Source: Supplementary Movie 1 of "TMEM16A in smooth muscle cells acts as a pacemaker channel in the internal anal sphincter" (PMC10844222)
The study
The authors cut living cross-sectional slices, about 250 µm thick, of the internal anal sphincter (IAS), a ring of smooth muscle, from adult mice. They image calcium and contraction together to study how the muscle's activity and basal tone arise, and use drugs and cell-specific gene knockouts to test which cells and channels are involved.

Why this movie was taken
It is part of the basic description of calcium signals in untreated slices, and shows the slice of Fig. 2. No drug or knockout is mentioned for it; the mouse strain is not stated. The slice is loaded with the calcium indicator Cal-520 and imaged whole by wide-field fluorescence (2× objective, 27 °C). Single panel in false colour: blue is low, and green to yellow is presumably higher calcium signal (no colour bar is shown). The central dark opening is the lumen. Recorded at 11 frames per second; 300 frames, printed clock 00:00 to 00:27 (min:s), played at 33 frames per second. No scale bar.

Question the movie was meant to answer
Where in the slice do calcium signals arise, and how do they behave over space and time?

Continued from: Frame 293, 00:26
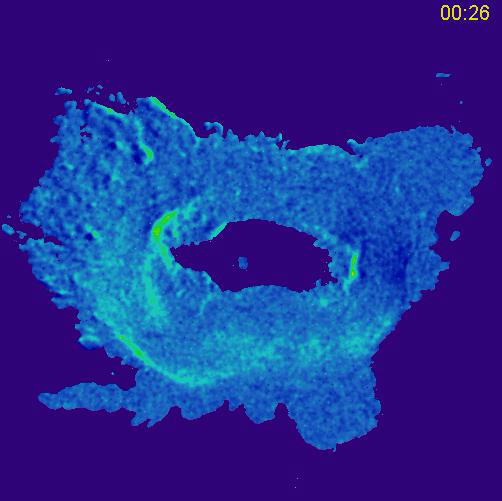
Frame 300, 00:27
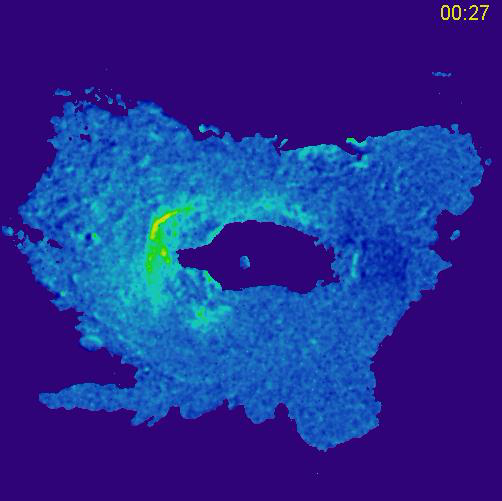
The pointed end now carries the cycle while the long arc recovers outer wall first. The arc's outer strip clears in about 0.4 s, and a small patch beside the lumen brightens afterwards, so excitation again reaches inner cells late. At the pointed end, the inner strip strengthens toward the arc's side and peaks before the tip draws slightly inward, which supports real calcium in inner cells. Only a diffuse rise forms outside it, with no sudden broad crescent, so the two-step firing I described is not obligatory.

In the last 0.3 s, activity spreads along the quiet side's luminal edge toward the end bundle, as expected of imperfect gap-junctional coupling, while the strip fades on its arc side. The bundle stays dark, probably still recovering, so ring-wide firing is not reached. Outer mottling smooths within about 0.2 s as calcium rises, more likely tissue returning to position than an outer calcium event.

The movie therefore ends with firing still segmental, one region recovering as the next is recruited.

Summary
The sphincter ring works as three loosely coupled muscle segments, each firing brief calcium events that sum into contraction. From other work, depolarisation opens L-type channels, and calcium-calmodulin activates myosin light chain kinase, which basal tone requires [PMC4844698].

The long arc fired about every 2.4 s (range 2.0-2.7 s), the end bundle about every 3.0 s (2.5-3.4 s) and the pointed end about every 3.3 s (2.9-3.8 s). Activity was usually staggered, and the lead passed from the arc to the bundle (16 s), back to the arc (19 s), then to the pointed end (21 s). Most of the ring became active together three times, near 5, 15 and 24-25 s, and fell almost silent near 23.5 s.

Outer-wall calcium fell to half in about 0.4 s, strips beside the lumen in 0.6-0.9 s. The lumen followed: it narrowed by 27-29% in area in the first two ring-wide events and at least 26% in the third, and by roughly 4-12% after staggered clusters. Narrowing lagged total calcium by about half a second, and the lumen reopened over several seconds, more slowly while segments kept firing. Contractions therefore visibly sum, although force was not measured. Recording appears to skip about 0.6-0.7 s just after 25 s, so intervals across it are omitted.

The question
The movie answers this largely. Calcium signals arise repeatedly in three regions: the arc's outer wall, the end bundle's outer edge and the pointed end. Each keeps its own rhythm, consistent with three pacemakers. Events are brief, spread mostly along the ring and often start in the outer wall before activity moves inward; the quiet side joins mainly along its luminal edge, when its neighbours fire. The near-ring-wide events show best at 00:05, 00:15 and 00:24; in the frames above, 00:15 and 00:24 show broad activity, 00:06 the inner strips left as the outer wall clears, and 00:27 segmental firing.

The movie cannot identify the initiating cells. Rhythmic intramuscular interstitial cells are one candidate [PMC7316801], but tone and slow waves are reported to be similar in mice depleted of these cells [PMC4844698]. Contraction also alters strip brightness, and the 2× objective does not resolve single cells.

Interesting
1. Ring-wide events recurred every 9.5 s, spanning four arc cycles and three pointed-end cycles both times, while the bundle's delay behind the arc slipped from 0.2 to 1.2 s over three cycles. Segments with different periods probably drift into phase, rather than follow one pacemaker. Confidence is moderate, with only three events. Longer recordings with phase analysis, gap-junction block and cuts between segments would test this.

2. Inner-wall calcium often outlasted outer-wall calcium, even where the lumen barely moved. Inner cells may have longer action potentials, more store release or slower calcium removal, and this could help sustain force between firings; the chloride channel TMEM16A is reported to be densest near the submucosa [PMC4844698]. Confidence is moderate, since tissue movement contributes at the pointed end. A ratiometric or reference dye, with contraction blocked, would test it; voltage imaging and store-release blockers could then separate the causes.

3. The pointed end fired in two steps in all three ring-wide events: a slow inner strip, then a sudden broad crescent. This could be a local depolarisation reaching action-potential threshold, perhaps helped by the arc. The pattern is clear, the cause uncertain, and it was absent from the staggered firings. Faster voltage imaging, L-type blockade and calcium reporters restricted to muscle or interstitial cells would test it.

